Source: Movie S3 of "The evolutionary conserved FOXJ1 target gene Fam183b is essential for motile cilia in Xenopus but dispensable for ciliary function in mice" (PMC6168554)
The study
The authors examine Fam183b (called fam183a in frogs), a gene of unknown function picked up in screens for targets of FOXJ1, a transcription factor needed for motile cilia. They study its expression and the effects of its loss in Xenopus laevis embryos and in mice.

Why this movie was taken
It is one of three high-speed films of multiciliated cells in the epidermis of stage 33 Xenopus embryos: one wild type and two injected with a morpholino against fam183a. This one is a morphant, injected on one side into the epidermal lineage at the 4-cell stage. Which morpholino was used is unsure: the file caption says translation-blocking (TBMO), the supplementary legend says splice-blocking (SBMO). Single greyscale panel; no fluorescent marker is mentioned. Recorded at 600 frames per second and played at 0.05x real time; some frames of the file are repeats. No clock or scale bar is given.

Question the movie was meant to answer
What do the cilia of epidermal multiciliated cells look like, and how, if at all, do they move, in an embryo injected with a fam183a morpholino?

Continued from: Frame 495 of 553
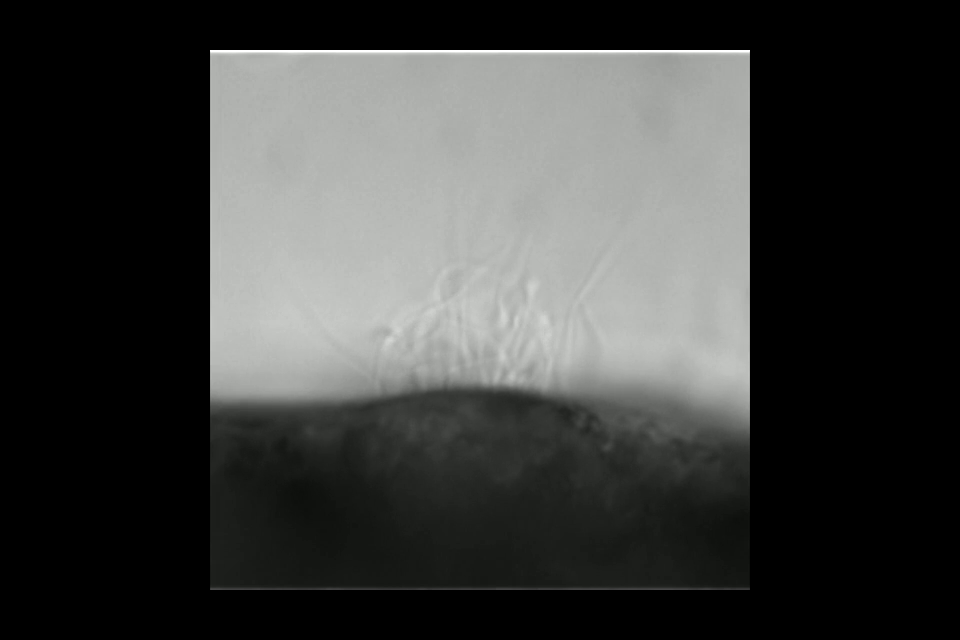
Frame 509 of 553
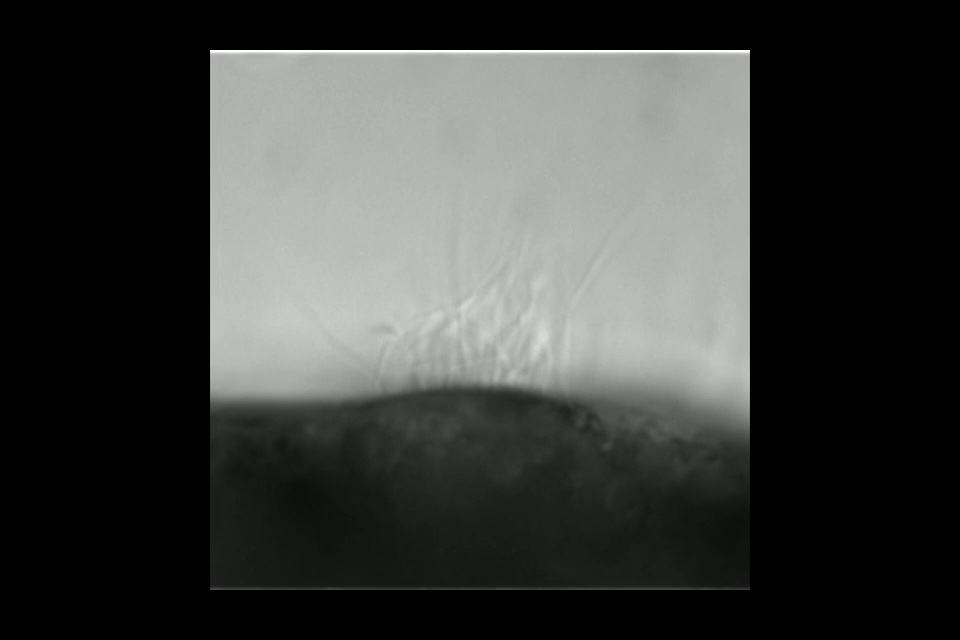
The travelling bend on the once-stalled flank runs out, and its cilium settles into the familiar inward lean instead of visibly starting a new stroke. The small loop narrows, flattens onto the leaning shaft and is gone within about 5 frames (roughly 8 ms). A crisp line then arches from the flank and turns more steeply upward over the tuft, and barely shifts for the last 7 or so frames. The hoop-forming cilium probably now lies along its neighbour, though it could have left focus. Ending again in this posture fits a stroke that stops at one point, or a catch against adjacent shafts; so short a hold could also be a normal pause.

At the opposite edge, the curved cilium leaves the kink, slips in toward the kinked cilium's upright base and fades from view, while the kink stays almost unchanged. Contact with that neighbour is therefore not what holds the bend, so a stiff axoneme or another attachment is likelier. The central distal segment hooks near frame 500 and straightens again by about frame 506, one cycle after its previous hook, although the leaning shaft partly overlaps it.

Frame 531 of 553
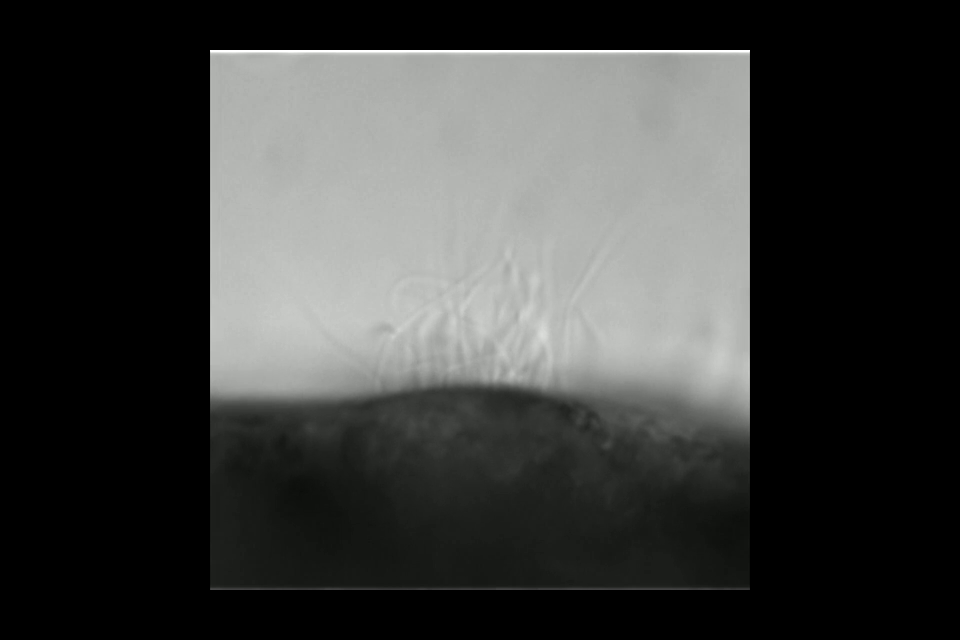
The hoop-forming cilium on the once-stalled flank starts a new bend, so its last stop was a pause rather than a lasting arrest. For about 15 frames the flank holds the inward-leaning line. A faint arch then lifts off beside the dark knob and within about 4 frames becomes a broad hoop, while the leaning shaft and knob stay beneath it. This supports two cilia here, one firing repeatedly and one nearly inert. The new hoop comes about 42 frames (70 ms) after the last, a spacing that happens to match the one before it; earlier gaps ranged from about 28 to 80 frames, so this cilium fires at irregular intervals. Dynein activation that pauses between strokes could explain that, as could neighbours that delay each one.

In the centre, a dark spot drops along the distal segment, then rises again, consistent with another hook on its usual rhythm. The leaning shaft now appears to reach that segment, so contact could couple them, or they may only cross. The edge cilium's kink persists as its curved neighbour bows outward and returns.

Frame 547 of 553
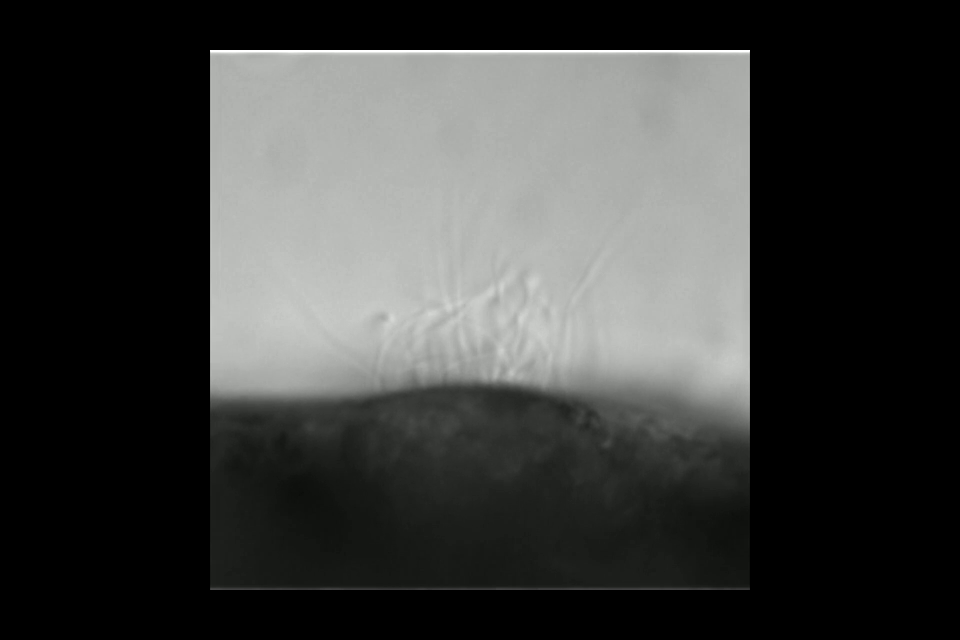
The hoop-forming cilium repeats its earlier stroke almost exactly: its bend moves inward over the tuft and shrinks, and is gone within about 11 frames (roughly 18 ms). Another bend on the same path strengthens the case for dynein-driven propagation toward the tip. Afterward a crisp line again leans inward, then bows and sinks as the dark knob lifts slightly. The leaning shaft may give under its neighbour's load or begin a weak bend of its own, if the two have not simply overlapped. The outer hoop on this flank has not fired since about frame 444, roughly 170 ms.

The central distal segment stands tall and thin, then drops back, still oscillating. Faint upright shafts above the tuft grow clearer, perhaps swinging into focus. The edge cilium keeps its kink while its curved neighbour fades and faintly reappears.

Near the movie's end, this morphant cell has motile cilia, but they move patchily, without a shared sweep. Defective dynein control and entanglement both remain possible; attributing either to fam183a needs more cells and a rescue.

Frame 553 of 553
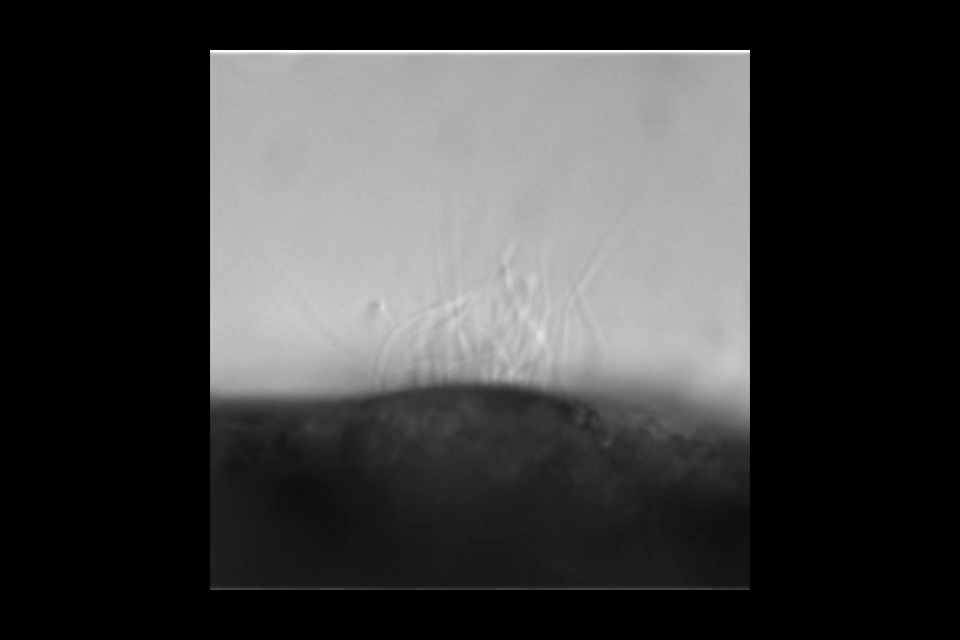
The central cilium unrolls its distal hook once more as the movie ends, so its oscillator is still running at the last frame. The dark spot at the bend rises over about 6 frames (at most 10 ms) and a short tip extends above it, the same smooth straightening I tracked earlier, while the lower shaft shifts little.

The leaning shaft on the flank lowers and fades at its far end as the central segment lifts. The two therefore part without an obvious pull on each other, which weakens my suggestion that contact couples them. The dark knob lifts gradually, and a thin shaft now links it toward the leaning shaft's shoulder. This fits the start of another excursion by a bent tip, either self-driven or carried by its neighbour.

The edge cilium keeps its kink while its curved neighbour swings back into view, bowing outward. Working and nearly immobile axonemes thus coexist to the end, and the movie leaves open whether faulty bend control or entanglement holds the immobile ones.

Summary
Epidermal multiciliated cells move fluid when dynein bends each 9+2 axoneme and many cilia sweep together. This morphant cell, filmed for about 0.92 s, carries a tuft of long cilia throughout, but only some move well. A central cilium hooks and straightens its distal part about every 23 frames to the last frame (38 ms, roughly 26 Hz), while its lower shaft moves less. On one flank, a hoop sweeps outward nine times at intervals of 29 to 82 frames (frame 165), then not after about frame 444. Beside it, another hoop rolls inward over the tuft about ten times (near frames 41, 218, 299, 495 and 531), suggesting bends spreading toward the tip. Both fall silent while a shaft holds an inward lean (about frames 387–434), then restart together. At the opposite edge, a kinked cilium keeps its shape from frame 1 to 553, rocking a few degrees, beside a curved neighbour that cycles every 27 frames or so at first and about 34 later. I saw no tuft-wide sweep. Flow was not measured, but such a tuft probably propels fluid poorly.

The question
The movie answers this partly. In this morphant cell the cilia are present and long, and several move, so motility is not abolished. Motion is patchy: local hooking in the centre, intermittent hoops on one flank, and shafts elsewhere that only rock, without a common stroke. Frames 1, 165, 407, 495 and 553 show the persistent kink; 165 and 495 show hoops, and 387–421 the stall. In the study's companion films, a wild-type cell's tuft sweeps together at about 18 Hz and carries particles past it, while the tuft of another morphant cell is almost motionless. This cell lies between them: what it lacks is coordination and full strokes, not speed. One cell per film, with no tracer or rescue and with the morpholino uncertain, cannot show that fam183a loss causes this, or separate faulty bending from entanglement.

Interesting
First, the central cilium oscillates at about 26 Hz, faster than the wild-type tuft, but mainly distally. Its motors may cycle while bends fail to engage the lower shaft, or neighbours may restrain it. I am confident of the rate, unsure of the cause. Tracing whole cilia in sparsely ciliated cells or isolated axonemes would help.

Second, the kinked cilium stays bent even when its curved neighbour leaves it, and it rocks roughly in step with a blunt-tipped shaft at about 20 Hz. This could be a structural defect, an attachment, or two overlapping cilia, shaken by moving fluid or neighbours. Confidence in the persistent shape is high, in the cause low. Focus series, electron microscopy and staining for dynein arms would distinguish these.

Third, the flank cilia fire irregularly, stop, and restart within a few frames of each other, often settling in the same lean. A stalked knob beside them makes two nearly identical excursions (about frames 77–121 and 325–370) and begins a third at the end. Strokes may pause at one switching point, or neighbours may catch and release each other. Confidence is low to moderate. Laser removal of neighbours, with control and rescued embryos, would test this.

